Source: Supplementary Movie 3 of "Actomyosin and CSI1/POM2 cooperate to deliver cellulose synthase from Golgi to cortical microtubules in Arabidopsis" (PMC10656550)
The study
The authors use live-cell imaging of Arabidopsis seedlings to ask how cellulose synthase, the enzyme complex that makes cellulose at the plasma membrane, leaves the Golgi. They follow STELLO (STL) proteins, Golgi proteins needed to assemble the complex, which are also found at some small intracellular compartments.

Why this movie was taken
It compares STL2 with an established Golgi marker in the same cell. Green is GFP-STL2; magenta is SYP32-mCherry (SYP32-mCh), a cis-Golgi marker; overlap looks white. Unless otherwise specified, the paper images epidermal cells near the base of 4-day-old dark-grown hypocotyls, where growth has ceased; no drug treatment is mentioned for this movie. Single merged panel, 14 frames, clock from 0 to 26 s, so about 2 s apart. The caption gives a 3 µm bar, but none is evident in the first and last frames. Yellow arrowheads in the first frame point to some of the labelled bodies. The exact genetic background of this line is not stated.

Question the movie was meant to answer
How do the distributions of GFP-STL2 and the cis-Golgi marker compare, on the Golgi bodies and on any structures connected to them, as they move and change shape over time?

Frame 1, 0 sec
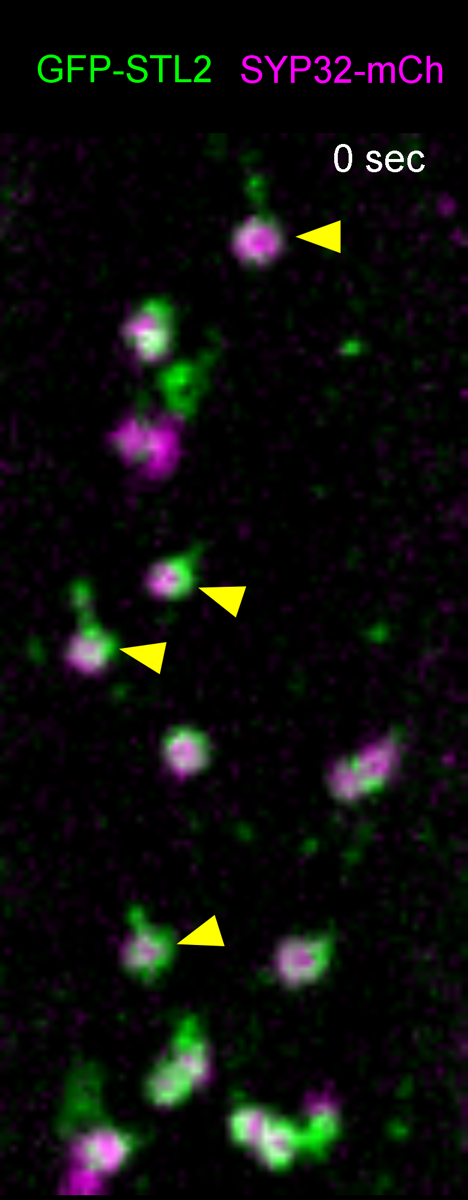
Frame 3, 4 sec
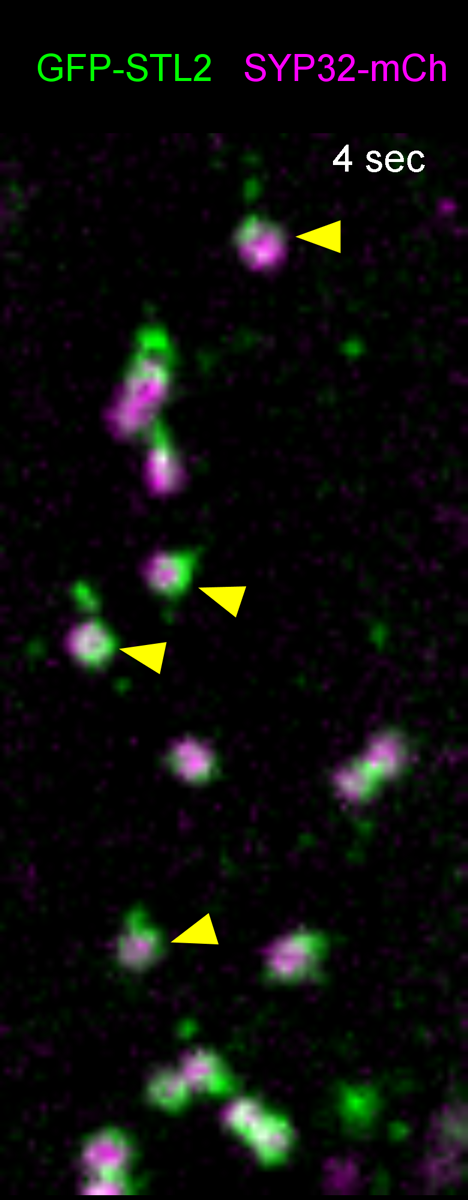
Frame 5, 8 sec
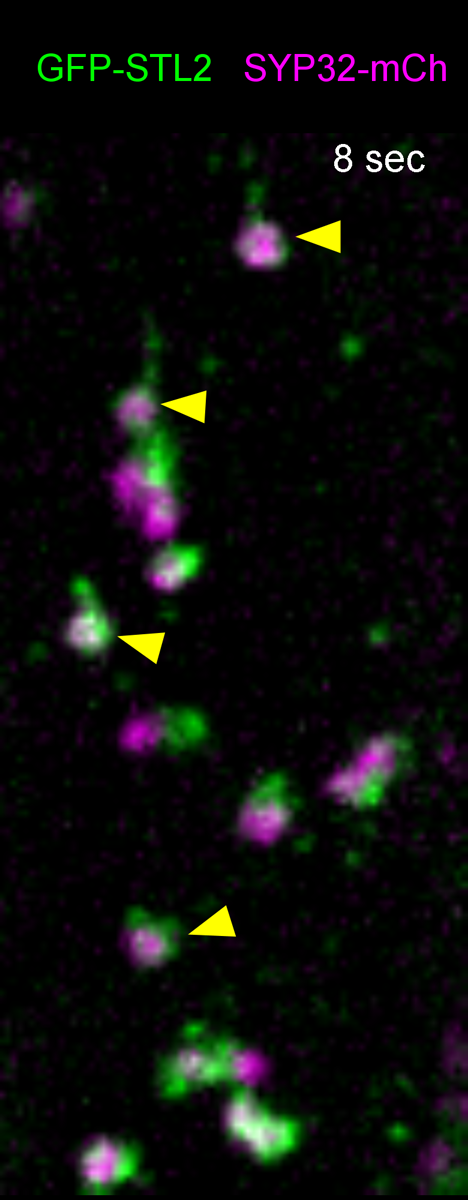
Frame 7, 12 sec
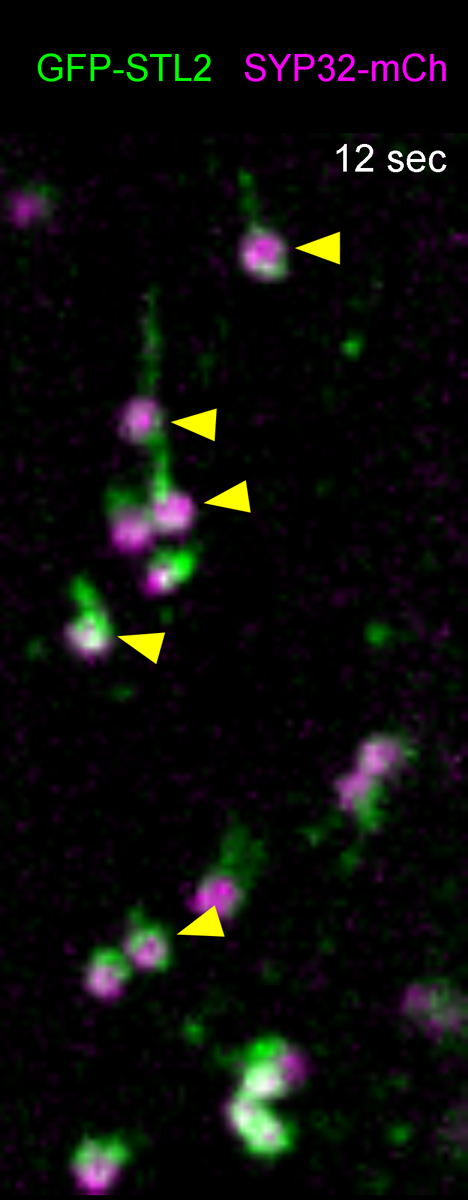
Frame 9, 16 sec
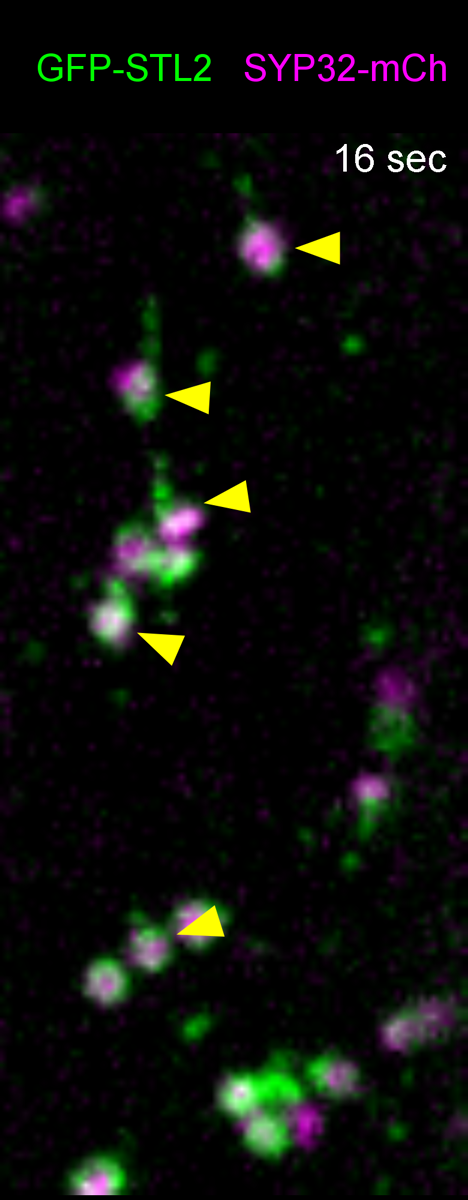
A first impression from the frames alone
One stationary STL2 punctum is met repeatedly by Golgi stacks, and a fast stack finally stops on top of it. Seen: an STL2 punctum without SYP32 appears by 2 s where a stack's projection had reached at 0 s. Stacks touch it at 6 and 8 s and leave it free from 10 to 18 s. At 18 s a stack leaves the side of the lowest arrowed stack with its markers widely split, and by 20 s it sits over the punctum, where it remains until 26 s. Inference: the punctum may mark a site where Golgi dock, perhaps an ER contact or a microtubule-associated site, where post-cis membrane is deposited or collected. Golgi stop-and-go movement is known; stopping at a pre-existing STL2 body is the unusual part. It is one case and could be coincidence in a crowded region.

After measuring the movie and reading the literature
Golgi stack halts beside a leftover STL2 dot
In one place in one movie, a small still spot carrying the Golgi protein STL2 is brushed by Golgi bodies and one finally stops against it, which fits the already reported habit of plant Golgi pausing next to cellulose-synthase compartments and is no more than chance would give here.

This is one dot and one arriving stack in one movie. The test the claim needs, whether stacks stay at dots more than at random positions, came out against it: 2 of 13 isolated fixed dots had a stack nearby for three or more consecutive frames, against 19% of random positions. This dot is one of the two only if the compromised 24-26 s frames are counted. Tests with microtubule, CSI1 or ER markers, z-stacks or photoactivation cannot be run on this movie.

Basal hypocotyl cells of dark-grown Arabidopsis contain small STL2-labelled compartments. The source paper identifies them as SmaCCs/MASCs, cellulose-synthase compartments on cortical microtubules, left when a Golgi tail anchors and breaks.

The dot is real. From 2 to 18 s it holds its place within about 2 px (0.04 µm), far above background in green and essentially without SYP32. At 0 s the site is covered by a green tail of the stack below, so the simplest origin is tail rupture, as seen in 4 of 5 other movies opened. That origin is inferred. Stacks touch the dot at 6 and 8 s and leave it free from 10 to 18 s.

The arrival is real, with corrections. The stack's SYP32 centre is 1.94 µm away at 16 s, 0.76 µm at 18 s, and 0.34-0.40 µm at 20-22 s: it abuts the dot, and is not centred on it. The widely split markers at 18 s are not biology. GFP is still at the previous position while SYP32 is 1.08 µm further on, as expected if channels are taken in turn. Across all stacks, though, split does not rise with speed (rho 0.03), so I claim this only here. At 24 s the upper field is displaced about 1 µm between channels, and at 26 s other fixed dots have moved. After 22 s the dot cannot be separated from the ring.

In favour of some link, this dot has more stack contact than the other 12, and in Movie 11 stacks stay against CSI1 puncta. No opened movie shows a clean repeat (0 of 5).

Golgi pausing at these compartments is known. The source's Introduction says so, and its peer review file quotes pauses near MASCs up to 73 s, mean 22 s. Crowell et al. 2009 could not be opened. Supplementary Fig. 3a, the figure of this experiment, shows no stop.

Conclusion: a correctly seen single event, partly misread through channel timing, that fits known behaviour. Recapture at dots shed by other stacks is not excluded, but only this case suggests it.

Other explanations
1. The punctum actively stops Golgi (docking or retrieval): about 8%. For: contacts at 6 and 8 s and one stop with the edge on the dot. Against: 2 of 13 dots with a stay, no enrichment over random; 8 of 13 dots never visited. Membrane exchange untested.
2. Shared-site pause, stack and dot independently tethered to one microtubule/CSI1 site: about 35%, included in the best explanation. For: Movie 11 stacks sit against CSI1 puncta; earlier work on pauses near MASCs is quoted in the peer review file. Against: no marker here, and no enrichment near dots.
3. Pure coincidence in a crowded lane: about 50%, included in the best explanation. For: random-position test. Against: this dot has stack contact in 6 frames (4 without 24-26 s), more than any of the other 12 (at most 3).
4. ER exit site or ER contact, or other: about 7%. PMC7322076 shows SYP32-labelled stacks capturing and releasing exit sites. Against: this dot carries STL2 and was uncovered by a Golgi tail. No ER marker, so untested.
5. Imaging artefact: not for the dot; yes for the 18 s marker split and the 24 s displacement.

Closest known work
Nearest paper opened: PMC10656550 (source). Same: STL2 dots, tail origin, and the statement, citing earlier work, that Golgi pause at SmaCCs/MASCs. Left as new: only that the paused-at dot is STL2-labelled and may predate the arriving stack, in 1 event.
PMC2685615 (Crowell et al. 2009, 'Pausing of Golgi bodies on microtubules regulates secretion of cellulose synthase complexes in Arabidopsis'): NOT opened, not in the open collection; title from the reference list of PMC11376394. Its pause data are known to me only through the quotation in the peer review file: GFP-CESA3, pauses near MASCs up to 73 s, mean 22 s. Same behaviour, different marker.
Gutierrez et al. 2009: not opened; quoted in the peer review file for Golgi associated with SmaCCs.
PMC7322076 (opened at passages): stacks labelled by mCherry-SYP32 capture and release ER exit sites. Similar meeting of stack and dot, different dot.
PMC4906169 (opened at passages): STL proteins at Golgi; nothing on pausing found with the words searched.

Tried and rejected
Noise or display artefact for the dot: rejected (peak far above background, steady for 16 s). Real separation of cis and later Golgi at 18 s: rejected (green still at the old position). Enrichment of stack stays at dots: not found.
Measurements that went against my own reading: marker split does not rise with frame-to-frame speed over all stacks (rho 0.03, P = 0.68; slow 0.24 µm, n = 105; fast 0.27 µm, n = 41), so channel timing is argued only for this stack at 18 s and the 24 s displacement; this dot has more stack contact than the other 12, which pure chance does not predict.
Discarded: a first count of paused stacks near dots (0 of 94 within 30 px), because the detector excluded dots close to stacks. A block registration script failed and was replaced by a check.

